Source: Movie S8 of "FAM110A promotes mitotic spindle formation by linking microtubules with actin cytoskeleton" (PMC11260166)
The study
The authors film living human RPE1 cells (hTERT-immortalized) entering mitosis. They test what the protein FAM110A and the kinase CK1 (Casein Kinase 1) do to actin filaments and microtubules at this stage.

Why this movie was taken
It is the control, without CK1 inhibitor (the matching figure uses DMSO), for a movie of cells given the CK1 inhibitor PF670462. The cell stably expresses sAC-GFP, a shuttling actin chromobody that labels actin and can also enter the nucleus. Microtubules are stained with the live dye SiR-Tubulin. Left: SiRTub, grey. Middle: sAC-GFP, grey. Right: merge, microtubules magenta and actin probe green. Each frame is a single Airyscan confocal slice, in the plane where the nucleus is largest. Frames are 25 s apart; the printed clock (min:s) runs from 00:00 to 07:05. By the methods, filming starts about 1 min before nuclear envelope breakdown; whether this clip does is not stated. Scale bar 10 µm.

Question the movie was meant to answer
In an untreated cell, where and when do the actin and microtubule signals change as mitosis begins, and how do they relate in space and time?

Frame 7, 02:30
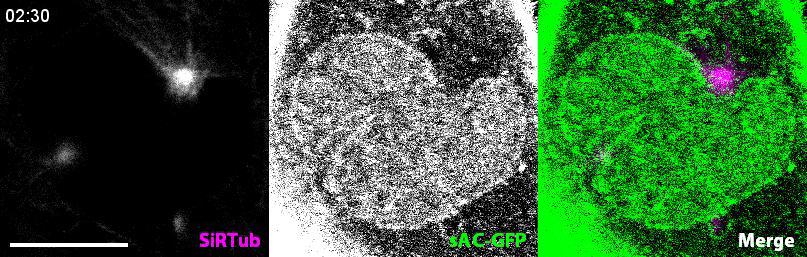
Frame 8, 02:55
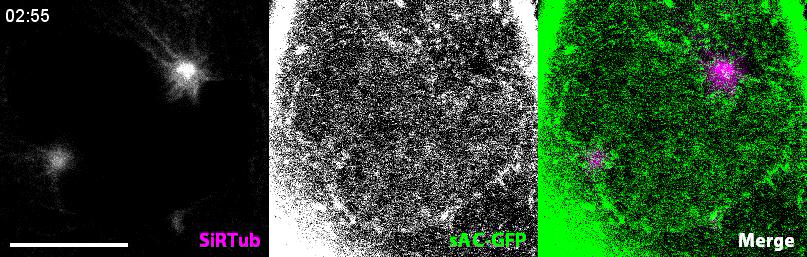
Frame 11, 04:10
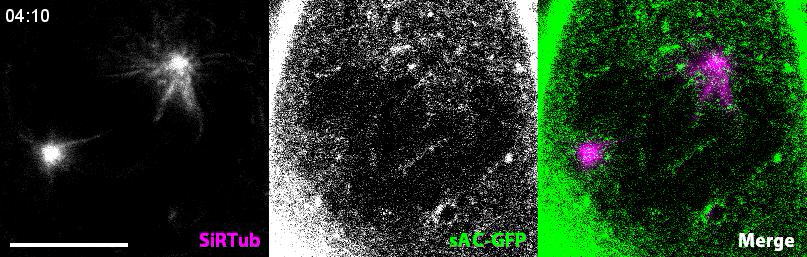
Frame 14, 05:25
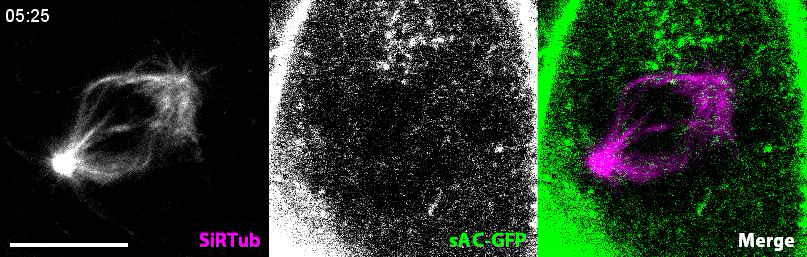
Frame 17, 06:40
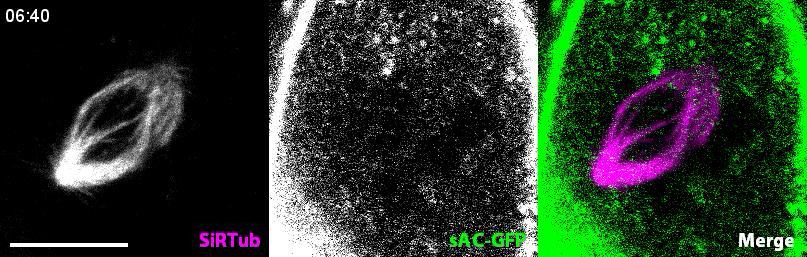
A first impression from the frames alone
An actin-probe line prefigures the path of a later spindle bundle and then fades. Seen: a short sAC-GFP line at 03:20 reaches about 6 µm by 03:45 with no tubulin detected on it. Faint tubulin appears along it at 04:10-04:35 and strengthens while the line breaks up (05:00-05:25). The line is also roughly parallel to the later pole-to-pole axis before any bundle spans it. Established: actin preceding spindle microtubules on shared tracks has been described in mouse fibroblasts. Inference: actin may be a transient guide that microtubules replace rather than a lasting scaffold. Both could instead follow a chromosome-free corridor, and the line could have moved into focus.

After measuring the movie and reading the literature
Brief actin line before one spindle bundle
In one dividing cell a short actin line appears just after the nucleus opens, near where a microtubule bundle later thickens, and then fades; the authors already mark this line as actin coming first, and the clip alone cannot show that actin steers the microtubules.

The strict tests came out against the neat version of this finding, so they come first. If the early actin line marks the route of the later bundle, the line as seen at frames 9-10, before tubulin is displayed on it, should pick out that route better than a nearby displaced copy. It does not: p is 0.07-0.88 in every later frame. Automatic ridge detection without hand-drawn paths says the same. Tubulin ridges at frame 12 lie close to actin ridges of frames 11 and 12 more than expected (p=0.002 and 0.005), but not clearly those of frames 10 and 9 (p=0.059 and 0.19). The line as seen at frame 11 beats random placement in the nucleus (p=0.027 and 0.002), but only marginally beats nearby paths (p=0.035-0.109).

What is seen is one line in one cell. It is real: it stands out at frames 9-12 and not at frame 8, reaches about 6 µm, and is in pieces by frame 12. Displayed tubulin on it is near zero at frames 9-10 and climbs from frame 11, while the actin fades against steady flanks. So the order of appearance on screen, and the fade, hold. But the line shifts about 0.66 µm between frames 10 and 11 without image drift, and the tubulin display is black over about 95% of the interior at frames 9-10, so an early faint microtubule could be hidden.

It does not repeat as a sequence in what I opened. Brief actin lines occur in 4 of 5 movies, but line first and then bundle on the same path was shown in 0 of 4 with tubulin. S9 was measured and went against it, S2 could not be read, S4 looks near-simultaneous, and S3 shows only specks.

A shared gap between chromosomes, movement through the single focal plane, or a hidden earlier microtubule can each give this picture. Steering and replacement are untested here.

None of it is new. Figure 5C marks this very line and bundle, the supplement names Movie S8 a guidance event, events are counted in Figs. 4F and 5D and Suppl. Fig. 3H, and the Discussion gives the same transient-guide inference. An earlier paper showed actin preceding kinetochore fibers by kymograph.

Verdict: the line, its on-screen lead and its fade are confirmed for one event; 'prefigures the path' is not; whether it guides cannot be told from this clip.

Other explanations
(a) Shared chromosome-free corridor, no guidance. FOR: co-alignment only when both are present, and weak against nearby displaced paths. AGAINST: the line is narrow and bright against its flanks, which does not by itself exclude a corridor. No DNA label; about 50%, compatible with the description above. (b) Focus: single slice, 0.66 µm jump between frames 10 and 11, pole separation falling from 13.7 to 11.5 µm. AGAINST: line followed over 4 frames. About 30% for the fade or for the jump (possibly a second filament). (c) Tubulin already present below the display floor at frames 9-10; weak frame-10 contrast. About 30%. (d) Actin on nuclear-envelope remnants; the nucleus was deeply indented. About 15%. (e) Noise or bleed-through: below 3%; z 7.7-11.7 over 4 frames, no matching tubulin at frames 9-10. (f) Bleaching as cause of the fade: below 5%; flanks steady.

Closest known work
Nearest: PMC11260166 (source; opened): same cell, same line, same proposed order and transient-guide inference. PMC6520610 (opened by keyword passages): same kind of probe; kymographs in NIH 3T3 show actin before microtubules on individual tracks, RPE-1 also imaged, guidance proposed; there spindle actin lasts about 11 min. Left as new: no biology; only a random-placement check, which weakens the reading for this clip. From search results only, not opened: PMC4421749 (tau, microtubules growing along actin bundles in vitro) and PMC6634967 (actomyosin on nuclear envelope remnants).

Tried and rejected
Withdrawn: my earlier statement that only part of one bundle is preceded by actin. On hand-seeded bundle paths sAC contrast stayed at or below 20 at frames 9-12, but the lower-right path, which runs by the visible line, also gave only 14-15 or less; the check missed a case I can see, so its negatives do not count. The same applies to the authors' upper event: not tested. Withdrawn: that S9 suggests actin first (a check went against it). Prediction from frames 9-10: negative. S2 lead time: unreadable, path touches an aster. Drift as cause of the line's shift: rejected. Bleaching as cause of the fade: rejected.

